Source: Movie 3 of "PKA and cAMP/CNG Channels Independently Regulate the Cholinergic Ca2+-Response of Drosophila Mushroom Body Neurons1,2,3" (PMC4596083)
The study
The authors image calcium activity in the mushroom bodies of living adult female Drosophila with opened head capsules. They apply nicotine to stimulate acetylcholine receptors and use genetics and drugs to test how parts of the cAMP pathway, including PKA, calmodulin and cyclic nucleotide-gated (CNG) channels, affect the response.

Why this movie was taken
It belongs to the tests of CNG channels. Left, Control (Canton-S control fly); right, cng-RNAi (cngc-RNAi(1), knocking down the channel gene cngc in the mushroom bodies). Both express GFP-aequorin in Kenyon cells (OK107 driver), which emits light when calcium rises. Pseudocolour shows detected photons (2-6 photons/pixel). The protocol is 25 µM nicotine for 1 min. The view covers the calyx/cell bodies and the lobes, but nothing is labelled in the frames. The opening image is a 120 s accumulation; in the movie, each frame sums 1 s of light, shifted by 250 ms, played at 25 frames/s. A clock in seconds is printed; its zero point is not stated. No scale bar.

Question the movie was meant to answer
How does the nicotine-evoked calcium signal compare, in level, place and timing, between the control and the cngc-RNAi fly?

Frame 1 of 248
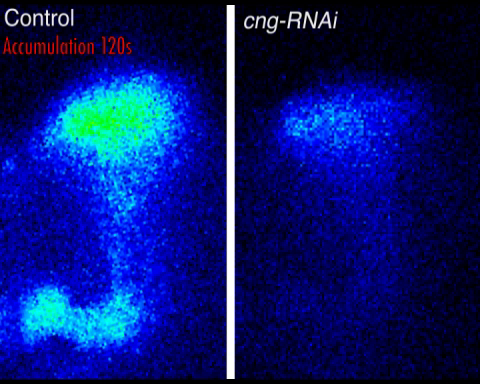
Kenyon cells, the intrinsic neurons of the mushroom body, receive acetylcholine from olfactory projection neurons on their dendrites in the calyx, beside their cell bodies. Their axons run together through the peduncle to the lobes, where they contact output neurons. Nicotine bypasses the projection neurons by opening nicotinic receptors directly; the resulting depolarization probably recruits voltage-gated calcium channels, and calcium-bound aequorin emits photons. The experiment asks whether CNG channels, cation channels opened by cyclic nucleotides and often calcium-permeable, contribute to this rise, perhaps through calcium/calmodulin-stimulated cAMP synthesis.

This opening image sums 120 s, so it shows where calcium-driven light was emitted overall, not a resting state or the order of events. The control's Kenyon cells emitted most in the calyx/cell-body region, with a fainter peduncle leading to two strong patches joined in the lobes, probably the medial lobe tip and the region where the axons branch, where the vertical lobe may also be seen end-on. In the cngc-RNAi fly, the calyx/cell-body signal is much weaker, the peduncle is a faint strand and the lobes only a dim haze. Its axons were therefore probably active, but far less than the control's. That fits a smaller calcium response, especially in axons, but less functional aequorin or weak signal falling below detection could contribute, and this is one fly per genotype.

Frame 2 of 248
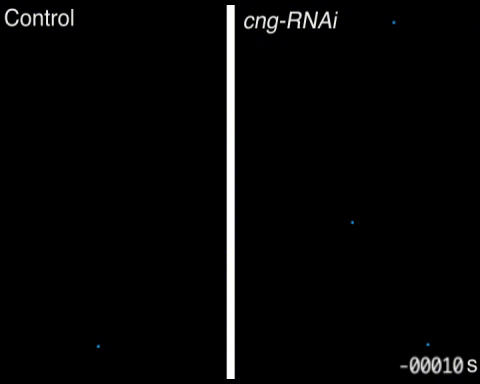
Kenyon cells in both flies now show no organised calcium signal, in calyx, peduncle or lobes. The clock reads −10 s, so this is probably a baseline before the nicotine response, although its zero point is not stated. The darkness after the opening image is not a fall in calcium, because the display has switched from 120 s of summed light to 1 s.

Quiet Kenyon cells are expected here: in other work they fire sparsely at rest, and aequorin emits steeply more light as several calcium ions bind, so low resting calcium yields almost no photons. The few isolated points, one in the control and three in the cngc-RNAi fly, do not trace the mushroom body and are best read as chance photons or detector noise. With a display floor of 2 photons per pixel, small differences in resting calcium, or in the amount of usable aequorin, would be invisible, so equal darkness does not prove equal baselines.

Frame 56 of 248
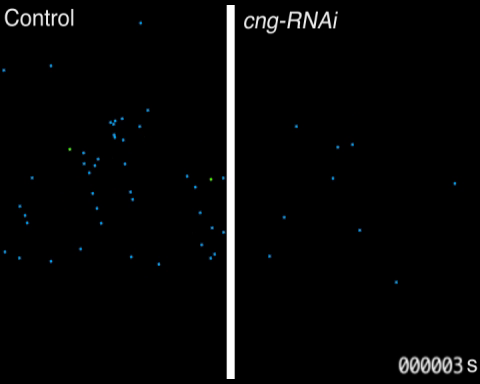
The control Kenyon cells are starting to respond: their calcium is now high enough for aequorin to emit above the display floor. Baseline hits average about two per frame until 1 s, rise to 10–16 between 1.5 and 2.5 s and reach roughly forty by 3.5 s, two of them at a higher photon count. The hits gather in loose clusters rather than spreading evenly, which suggests Kenyon cell tissue, but they are too sparse to say whether calyx or lobes lead. Nicotine receptors are probably opening as drug penetrates the tissue, with depolarization then recruiting voltage-gated calcium entry. Aequorin's steep calcium dependence could make the onset look later and sharper than the calcium rise itself.

The cngc-RNAi Kenyon cells also seem to begin responding, only faintly. They give about ten hits from 3 s, three times their baseline average of three, and about half fall in the calyx/cell-body region instead of scattering. The two flies therefore start within about 1–2 s of each other, so nicotine probably reached both, and the difference so far is in how fast calcium builds. The onset near zero supports the earlier baseline reading, but zero could mark nicotine or response onset.

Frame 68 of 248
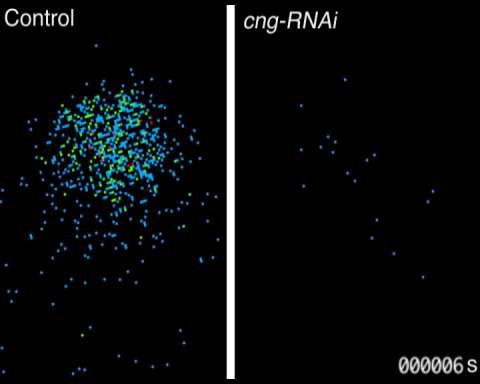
The control Kenyon cells are now mounting a strong calcium response, led by the calyx/cell-body region. Aequorin hits rise from about forty to several hundred in 3 s, first in a loose core, then across a broad rounded domain with many pixels at higher photon counts. The scatter toward the peduncle and lobes thickens but forms no clear tract, so axonal calcium is lower, later or below detection. A somatodendritic lead fits nicotinic receptors on calycal dendrites, and earlier aequorin work also found a fast nicotine response in calyx and cell bodies, which tetrodotoxin did not block [PMC1803028]. Voltage-gated calcium entry probably amplifies the rise. Aequorin's nonlinearity exaggerates this steepness, and scattered light may widen the domain.

The cngc-RNAi fly gives only about 10–25 hits per frame, but that is several times its baseline and more than half lie in the calyx/cell-body region, so its weak somatodendritic response is real and growing slowly. The gap between flies is now large mainly because the knockdown cells fail to accelerate, consistent with CNG channels supporting the early calcium rise, though slower drug penetration or less usable aequorin remain possible.

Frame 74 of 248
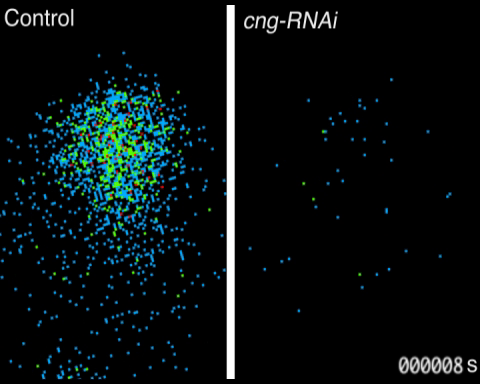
The control Kenyon cells are carrying their calcium response from the calyx/cell bodies into the axons. The somatodendritic domain grows denser while its edge toward the peduncle lengthens into a tapering extension. A separate small cluster, including higher-count pixels, builds from about 7 s at the far end of the field, well beyond the tip of the extension. It may be part of a lobe, but it lies beyond where the lobe patches sit in the opening image, so other labelled cells or scattered light are also possible. The gap between them is only diffusely filled. Spikes reach axons within milliseconds, so the slow lengthening over seconds probably reflects gradual recruitment, axonal calcium slowly crossing aequorin's threshold, or later drug access. The highest-count pixels in the calyx stop increasing, hinting that its steepest phase is ending.

The cngc-RNAi fly roughly doubles its hits to about forty, loosely grouped in the calyx/cell-body region, so its response is climbing slowly. It reaches only what the control showed at 3.5 s, so knockdown appears to slow and reduce the response without abolishing it, though drug access and aequorin content still could contribute.

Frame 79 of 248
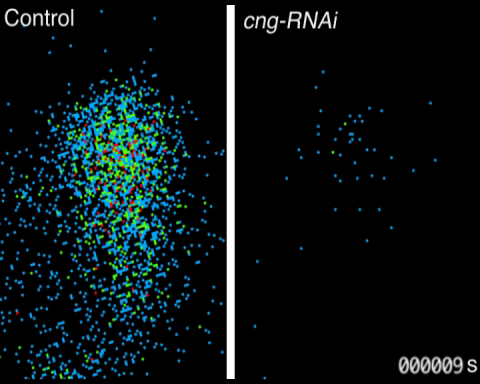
The control Kenyon cells now carry high calcium into the proximal axons. Within about a second, the tapering extension becomes a dense tongue along the probable peduncle, and high-count aequorin pixels spread toward it. The calyx/cell-body emission as a whole has levelled off since about 8 s, and its margin farthest from the peduncle thins slightly, so the centre of activity is shifting toward the axons. Calcium may be falling at that margin, or aequorin may be being consumed there. The separate cluster beyond the lobe positions persists in place. The tongue's advance is far slower than spikes and too fast for calcium diffusing along axons. It more likely reflects successive axonal segments crossing aequorin's threshold as voltage-gated entry builds, or drug reaching deeper tissue.

The cngc-RNAi fly stays near 45 hits, but they now concentrate in the calyx/cell-body region. That strengthens the case for a weak somatodendritic response, with no clear axonal signal so far. Axonal calcium could still lie below the display floor.

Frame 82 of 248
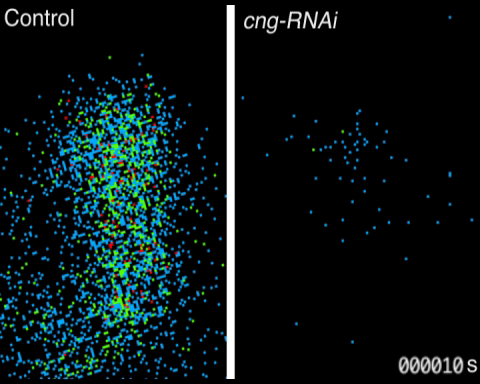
The control Kenyon cells' calcium response is moving from the somatodendritic region into the distal axons. In under a second, aequorin emission along the peduncle thickens and ends in a compact, high-count focus, probably where the axons branch into the lobes. This matches one of the strong lobe patches in the opening image. Emission toward the other lobe patch also fills in. Meanwhile the calyx/cell-body core progressively loses density and high-count pixels, so its emission is past its peak as the axons still climb. Calyx calcium may be falling through clearance, receptor desensitization or calcium-channel inactivation, but aequorin consumption would look the same. The axonal rise probably reflects continuing voltage-gated entry, although drug reaching deeper tissue remains possible.

The cngc-RNAi Kenyon cells rise only slightly, to about fifty hits, clustered in the calyx/cell-body region with no peduncle or lobe pattern. The knockdown response therefore still looks somatodendritic and weak, while the control's axons are strongly engaged.

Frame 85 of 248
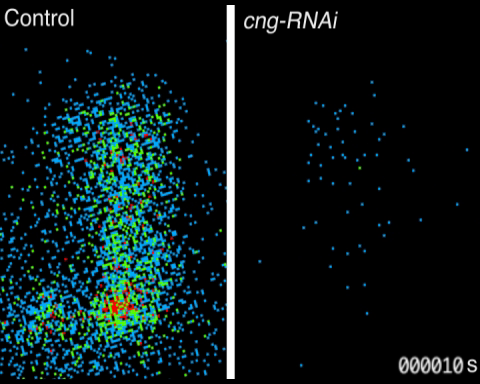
The control Kenyon cells have shifted their strongest calcium signal from the calyx to the lobes. Over about 0.75 s, the focus at the probable axon branch point broadens and packs with top-count aequorin pixels, becoming the densest emission anywhere in the mushroom body. The probable medial lobe tip gathers from diffuse scatter into a distinct patch almost in parallel. The earlier cluster beyond the lobes is still present while this patch forms, so the patch is not simply that cluster moved by a shifting brain. Many Kenyon axons split into two branches, so a near-joint rise fits both branches being driven by the same depolarization, with voltage-gated channels at output synapses probably adding calcium. Nicotine reaching the lobes directly remains possible. A vertical lobe seen end-on could also make the branch focus look stronger per pixel. The calyx/cell-body region keeps thinning and loses high-count pixels, while the peduncle stays active.

The cngc-RNAi Kenyon cells hold near fifty hits, mostly in the calyx/cell-body region. A few lie toward the peduncle, but no tract or lobe focus forms, so the difference between flies is now greatest in the axons.

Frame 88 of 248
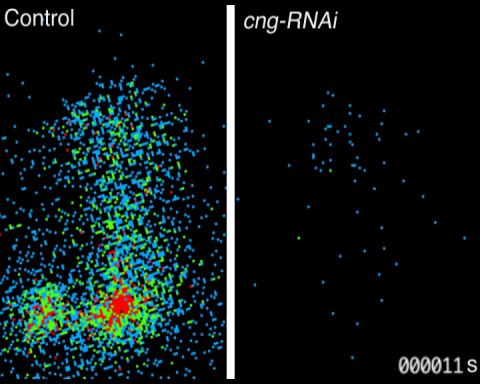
The control Kenyon cells now concentrate their calcium response in the lobes while the upstream compartments decline. In about 0.75 s, the probable branch-point focus consolidates into a solid core of top-count aequorin pixels. The probable medial lobe tip tightens into a compact, high-count patch, and emission between the two strengthens along what is probably the medial lobe. The peduncle, still active before, now thins, and the calyx/cell bodies keep fading. Calcium rising in the lobes as their supplying axons dim argues against simple passive spread and suggests local entry, probably through voltage-gated channels at the dense output synapses, perhaps with nicotine acting there directly. If zero marks nicotine onset, the drug is still present, so upstream fading would reflect desensitization, clearance or aequorin consumption. The core has reached the display ceiling, so further increases there would be hidden.

The cngc-RNAi Kenyon cells stay near fifty hits, mostly calyx/cell-body, with no lobe focus. Their weak response has plateaued rather than merely lagging toward the control's axonal phase, at least so far.

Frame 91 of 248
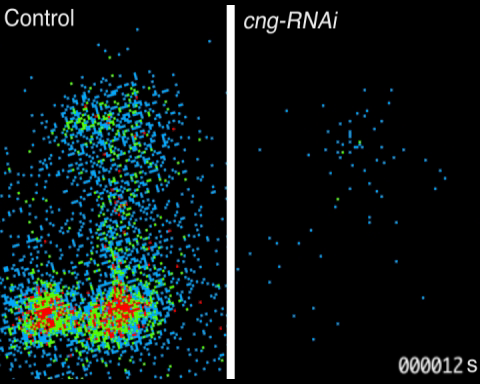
The control Kenyon cells' calcium peak is moving outward along the axons to the probable medial lobe tip. Within about 0.75 s that patch goes from scattered high-count aequorin pixels to a dense core at the display ceiling. Meanwhile the branch-point core breaks into mixed counts and its emission spreads more evenly across a wider patch, so its most active axons are probably past their peak while neighbours are still climbing. The tip therefore peaks later than the branch point, which corrects my earlier "near-joint rise". A delay this long points to slowly building local calcium entry or later nicotine access rather than spike conduction, although faster aequorin consumption at the branch point could exaggerate it. The peduncle thins to a narrow strand entering the branch point, and the calyx/cell bodies stay dim but active.

The cngc-RNAi Kenyon cells remain near fifty to sixty hits, still clustered in the calyx/cell-body region. The few scattered hits elsewhere form no lobe pattern, so no delayed axonal phase has appeared.

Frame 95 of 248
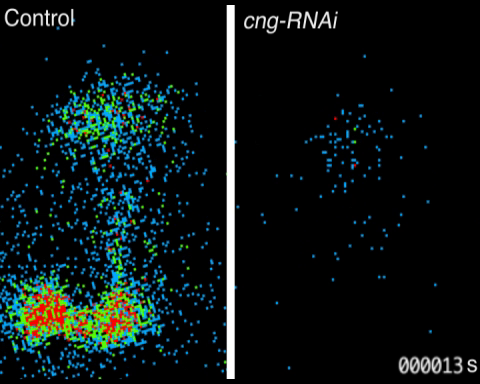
The control Kenyon cells now have their strongest calcium signal at the probable medial lobe tip, which has overtaken the branch point. Over about 1 s, the tip's ceiling-level core expands across most of that patch, while high-count aequorin pixels fill the stretch between the two, so the probable medial lobe becomes one continuous active band. The branch-point signal stays mixed and the peduncle thins to a faint strand. A lobe still climbing with such weak upstream signal strengthens the case for local entry, probably through presynaptic voltage-gated channels or nicotine acting there. The calyx/cell bodies begin to recover from their low near 11.5 s, but only in the part farther from the peduncle; the part beside the peduncle keeps fading. Fresh calcium entry is therefore starting in that farther part, where aequorin is not exhausted.

The cngc-RNAi Kenyon cells rise to roughly eighty or ninety hits, denser in the calyx/cell-body region and including two higher-count pixels. My earlier "plateau" was therefore premature: this response is still building slowly. A few hits lie toward the peduncle, but no lobe pattern appears, so the axonal deficit remains.

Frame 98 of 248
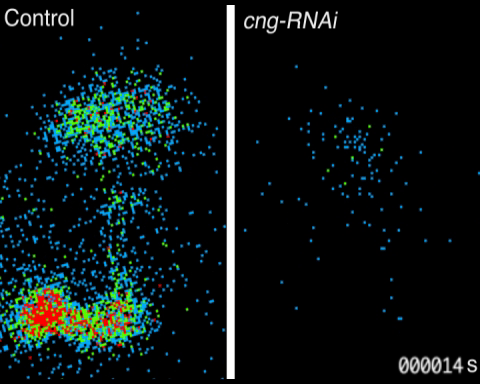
The control Kenyon cells are splitting their response between the two ends of the neuron: calcium climbs again in the calyx/cell bodies while the axons between fade. Over about 0.75 s, the calyx/cell-body domain steadily becomes denser and broader, with more mid-count aequorin pixels. The peduncle thins and is now nearly separated from it. This second rise is not a repeat of the first. The early response was centred beside the peduncle, and that part does not recover; the new rise is centred farther away and already exceeds what that tissue showed earlier. The lobe patches hold still meanwhile, so a shift of the whole brain does not explain it. Continued nicotine may be recruiting later Kenyon cells, or dendrites and cell bodies may be responding at different times. Where emission rises again, lasting receptor desensitization or aequorin exhaustion is unlikely; beside the peduncle, either could hold it down. In the lobes, the probable medial tip packs into a solid ceiling-level core while the branch point loses top-count pixels, so the tip outlasts it, consistent with local calcium control in each axonal compartment.

The cngc-RNAi Kenyon cells hold near 90–100 hits, still centred on the calyx/cell bodies, a change close to flicker. Sparse hits beyond them form no clear peduncle or lobe signal.

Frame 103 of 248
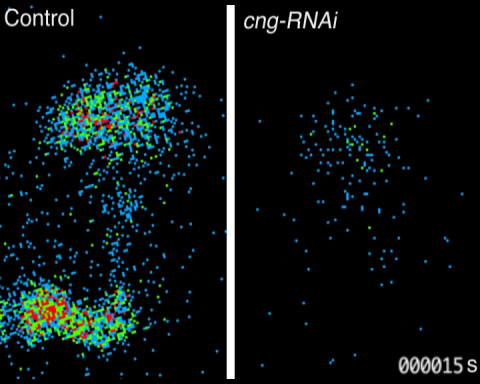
The control Kenyon cells' axonal response has passed its peak even at the probable medial lobe tip, while the calyx/cell bodies reach a second, sustained high. Over about 1.25 s, the tip's solid ceiling-level core breaks into mixed aequorin counts, the branch-point patch narrows and the peduncle loses most of its mid-count pixels. The calyx/cell-body domain instead becomes more compact and gains high-count pixels, although its total emission stops rising at about 14.5 s. Somatodendritic drive therefore persists without sustaining the lobes, perhaps because axonal calcium channels inactivate, clearance catches up or inhibitory feedback onto the axons builds. Local aequorin consumption, greatest where emission was strongest, could produce the same lobe decline.

The cngc-RNAi Kenyon cells build further, to roughly 130–150 hits with more mid-count pixels in the calyx/cell-body region, still beside the peduncle as in the control's first phase. A loose trail toward the probable proximal peduncle recurs, hinting at weak axonal calcium, but no lobe signal forms. The knockdown response is still rising as the control's lobes decline, so it looks slower as well as smaller.

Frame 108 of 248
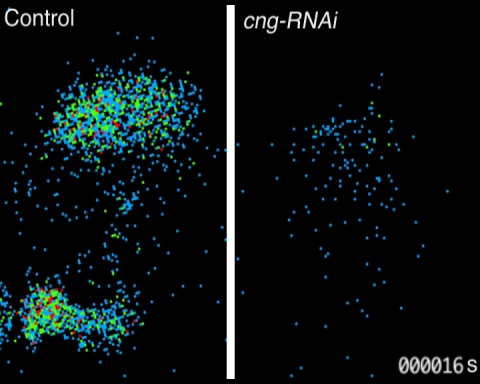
The control Kenyon cells are shutting down their axonal calcium response, in the order in which the axons peaked. Over about 1.25 s, the branch point drops to mostly low aequorin counts, while the probable medial lobe tip loses its ceiling-level core more slowly and remains the strongest axonal site. The peduncle is reduced to a few hits around one small persistent cluster. This matching order suggests that each compartment runs its own rise and decay, probably through channel inactivation and calcium clearance, although local aequorin consumption would also follow it. The calyx/cell bodies hold a steady total, with high-count pixels only fluctuating; sustained nicotinic drive probably now roughly balances clearance.

The cngc-RNAi Kenyon cells hold near 125–150 hits, with fewer mid-count pixels and a looser spread along the probable peduncle, now well above baseline. Their calyx climb has paused, at least briefly, while a weak signal seems to be entering the axons; no lobe patch stands out yet.

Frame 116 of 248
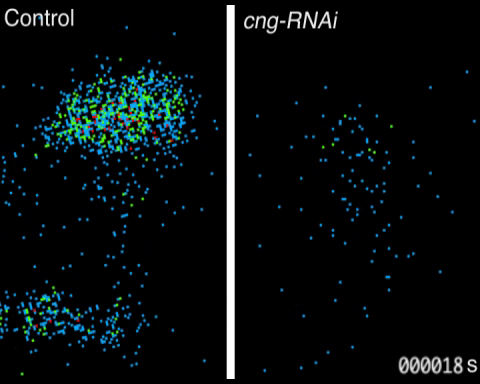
The control Kenyon cells are rapidly ending the axonal part of their response while their calyx/cell bodies stay active. In about 2 s, the probable medial lobe tip falls steadily from a dense patch with many top-count aequorin pixels to scattered hits, and becomes nearly as weak as the branch point. Aequorin's steep calcium dependence means a modest calcium fall could produce this collapse, and local consumption may add to it. The calyx/cell bodies thin only slightly, so somatodendritic entry probably continues while axonal entry fails, perhaps through calcium-channel inactivation or inhibitory feedback.

The cngc-RNAi Kenyon cells drift down to roughly 100–110 hits, so their calyx/cell-body signal peaked near 15–16 s. The remaining hits stretch along the probable peduncle, and a few now gather near the probable branch point, hinting that a weak axonal response is arriving as the control's ends. The knockdown thus lacks the strong early phase and carries calcium into the axons late and faintly.

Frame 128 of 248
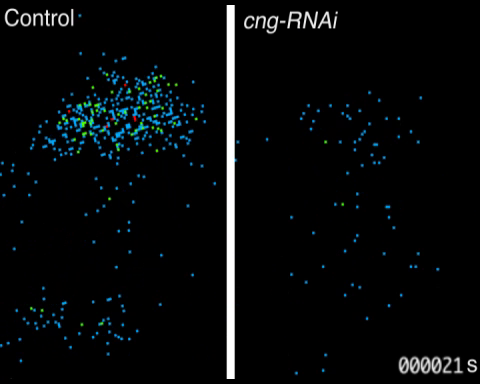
The control Kenyon cells are now ending the somatodendritic part of their response too, a few seconds after the axons. The calyx/cell-body signal holds up fairly well until about 19 s, then thins to roughly half its hits by 21 s and loses most high-count aequorin pixels across its whole extent. My earlier balance between nicotinic drive and clearance was therefore brief. If zero marks nicotine onset, the drug is still present, so receptor desensitization, calcium-channel inactivation and calcium extrusion or uptake probably outweigh entry, though aequorin consumption could contribute. The lobes fade to a few dozen hits at the probable medial tip and branch point, and the peduncle is almost silent.

The cngc-RNAi Kenyon cells also decline, from about 110 to 60–70 hits, but the loss is mostly in the calyx/cell bodies. Hits at lobe level hold steady, densest near the probable branch point and now increasing toward the probable medial tip, so a faint, late axonal response probably persists. Both calyces decaying together suggests the knockdown mainly limits how much calcium rises there, rather than how the response ends.

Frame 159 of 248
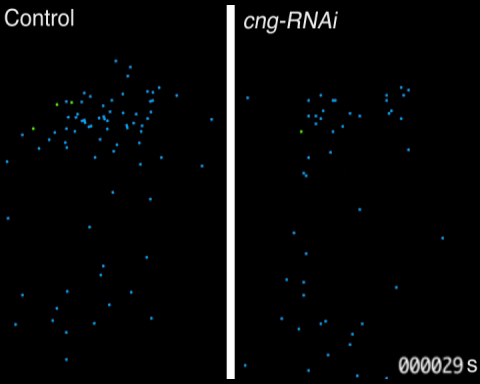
The control Kenyon cells are bringing their somatodendritic calcium down to a low tail. Calyx/cell-body hits fall steeply across the whole domain from 21 to 27 s, then slow, leaving about 70 by 29 s with almost no higher-count pixels. The lobe patches have dissolved into sparse hits. If zero marks nicotine onset, the drug is still present, so nicotinic receptor desensitization and calcium removal by pumps and exchangers probably explain the decline. Aequorin's steep calcium dependence exaggerates the drop, and consumption could add to it.

The cngc-RNAi Kenyon cells hardly change in total, staying near 50–80 hits, far above their baseline of about three. The two flies therefore now emit at similar levels, which weakens my earlier "decaying together": the knockdown keeps a flat, low tail. Its axons now show their clearest response: taken over several seconds around 23–26 s, hits gather in two faint patches below the calyx, matching the probable branch point and medial lobe tip. This comes about 10 s after the control's lobe peak and at roughly a hundredth of its emission. The knockdown axons therefore do respond, late and very weakly. CNG channels may thus mainly support the large, fast transient rather than permit calcium to reach the axons at all.

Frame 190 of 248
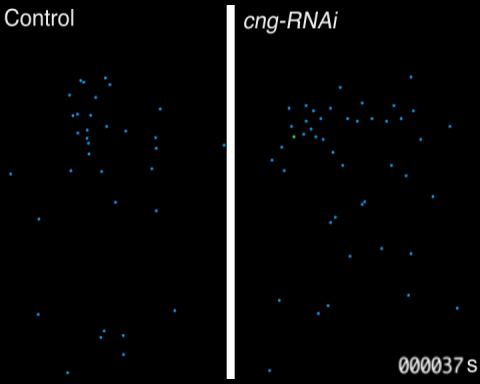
The control Kenyon cells are bringing their remaining calcium down close to aequorin's detection floor, while the cngc-RNAi cells hold their low signal and now emit more. Control hits fall from about 80 to 30–40 between 29 and 37 s, leaving only a small loose calyx/cell-body group and no lobe or peduncle pattern. The knockdown fluctuates between about 40 and 80 hits. Its faint lobe signal dies away over these seconds, but the calyx/cell bodies hold or slightly gain, so its axonal response ends while the somatodendritic one persists, as in the control's earlier sequence.

This crossover means that a uniformly smaller aequorin supply cannot by itself explain the knockdown's weak response, since that would scale down the tail as well. The control's large transient may have consumed more aequorin, or triggered stronger receptor desensitization and calcium removal, so its tail ends sooner. A smaller calcium load in the knockdown probably leaves slow, CNG-independent nicotinic entry running for longer, although later drug access remains possible.

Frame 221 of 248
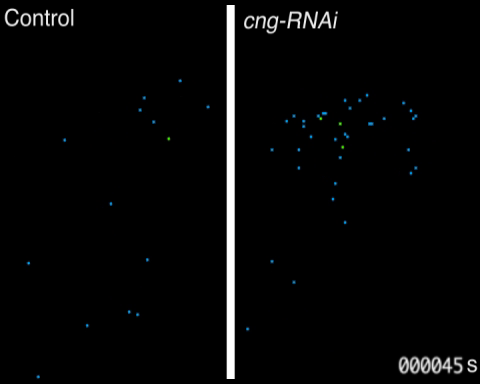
The control Kenyon cells have brought their calcium signal low but not quite back to its pre-response level, while the cngc-RNAi cells sustain a weak, slowly declining somatodendritic response. Control aequorin hits drift from about 33 at 37 s to about 15–25 at 45 s, against about two before the response. No single second shows a clear calyx/cell-body group, yet over several seconds the hits still favour that region, so some somatodendritic elevation remains. If zero marks nicotine onset, the drug is still being applied, so the response is ending from within, probably through nicotinic receptor desensitization and calcium extrusion. Aequorin consumption could hide part of the remaining elevation.

The knockdown falls gently from about 50 to 35–40 hits, repeatedly gathered at the calyx/cell bodies, with no lasting peduncle or lobe signal. Such persistence suggests slow calcium entry nearly balanced by removal and needing little CNG activity, although RNAi may leave some channels. Less desensitization after a smaller response remains a guess. The CNG-dependent difference thus lies in the strong, fast, axon-invading transient, not in response duration.

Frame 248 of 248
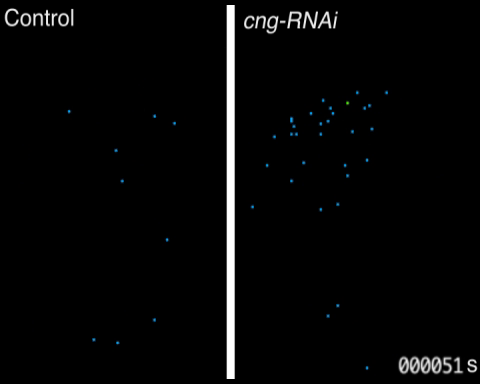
The control Kenyon cells hold only a trace of somatodendritic calcium signal, while the cngc-RNAi cells keep a weak one that is slowly fading. Control aequorin hits fluctuate between about 6 and 20. They look scattered in any one second, but they remain several times the pre-response average of two and still favour the calyx/cell-body region, so the control has not fully returned to baseline. The knockdown gives about 20–37, gathered at the calyx/cell bodies and now almost all at the lowest count. Removal and receptor desensitization probably slightly outweigh a small residual nicotinic entry in both.

Over the whole movie, the knockdown Kenyon cells began at nearly the same time but rose far more slowly and weakly. They sent only a faint, late signal through peduncle to lobes where the control's axons responded strongly. CNG channels therefore probably amplify and speed calcium entry, perhaps through calcium/calmodulin-driven cAMP, rather than being needed to start it. The control's lower tail may partly reflect aequorin consumption, and with one fly per genotype, drug access and expression differences remain possible.

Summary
Kenyon cells receive acetylcholine on calycal dendrites and send axons through the peduncle to the lobes. Nicotine opens their receptors directly, voltage-gated channels probably add calcium, and aequorin reports it with a steep calcium dependence. Both flies were nearly silent before 0 s, which is probably nicotine onset.

The control's emission rose from 1–3 s and became strong in the calyx/cell bodies by about 6 s, levelling off near 8–9 s. By 9–10 s it extended along the probable peduncle. The probable axon branch point peaked near 12 s and the probable medial lobe tip near 13–14 s. The calyx/cell bodies dipped near 11.5 s, then rose again to a plateau at about 14.5–17 s, but in the part farther from the peduncle. The lobes had collapsed by 18 s, the calyx/cell bodies fell from about 19 s, and a trace above baseline remained at 51 s.

The cngc-RNAi cells began weakly at about 3–4 s in the calyx/cell bodies and peaked near 15–16 s. A faint trail then followed the peduncle, and two very weak lobe patches were clearest at about 23–26 s. A low, slowly fading calyx/cell-body signal lasted to 51 s.

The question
The cngc-RNAi fly's signal is much weaker, starts within 1–2 s of the control's, climbs far more slowly, and has only a late lobe response at roughly a hundredth of the control's emission. Frames 79 and 95 show the contrast in level and place, and the 120 s sum in frame 1 agrees. The knockdown is not simply briefer: frame 116 shows it active as the control lobes collapse, and frame 248 shows it outlasting the control.

The movie answers clearly for these two flies, but only partly for CNG channels generally. It shows one fly per genotype, and the control is the same recording used in the paper's Movies 1 and 2, so it adds no replicate. Usable aequorin and drug access may differ, and no RNAi-line or driver control is shown. The display hides low counts and aequorin is nonlinear, so the difference in light overstates the difference in calcium.

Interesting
1. Control compartments peak separately, and the second calyx/cell-body rise occupies a different part of that region from the first. This could mean dendrites and cell bodies responding in turn, or later-recruited Kenyon cells. I am confident of the sequence, less of its cause. Test: compartment-resolved GCaMP in Kenyon cell subtypes, with local nicotine and calcium-channel block.

2. The knockdown's weak tail outlasts the control's, and its axons respond about 10 s late. A large transient may promote desensitization or calcium removal, or simply consume aequorin. I am confident of the crossover here, fairly confident of the late axonal signal, unsure of the causes. Test: measure remaining aequorin by detergent lysis, and repeat with GCaMP across many flies.

3. In the control, a small cluster lights from about 7 s beyond the later lobe patches. It persists while the medial patch forms and then fades, so a shift of the whole brain explains it poorly; a similar cluster appears in the IBMX recording of Movie 1. It could be another lobe or Kenyon cell subtype, other driver-labelled cells or scattered light. I am fairly sure it is a separate source, unsure what. Test: overlay the GFP anatomy and track it during the response.

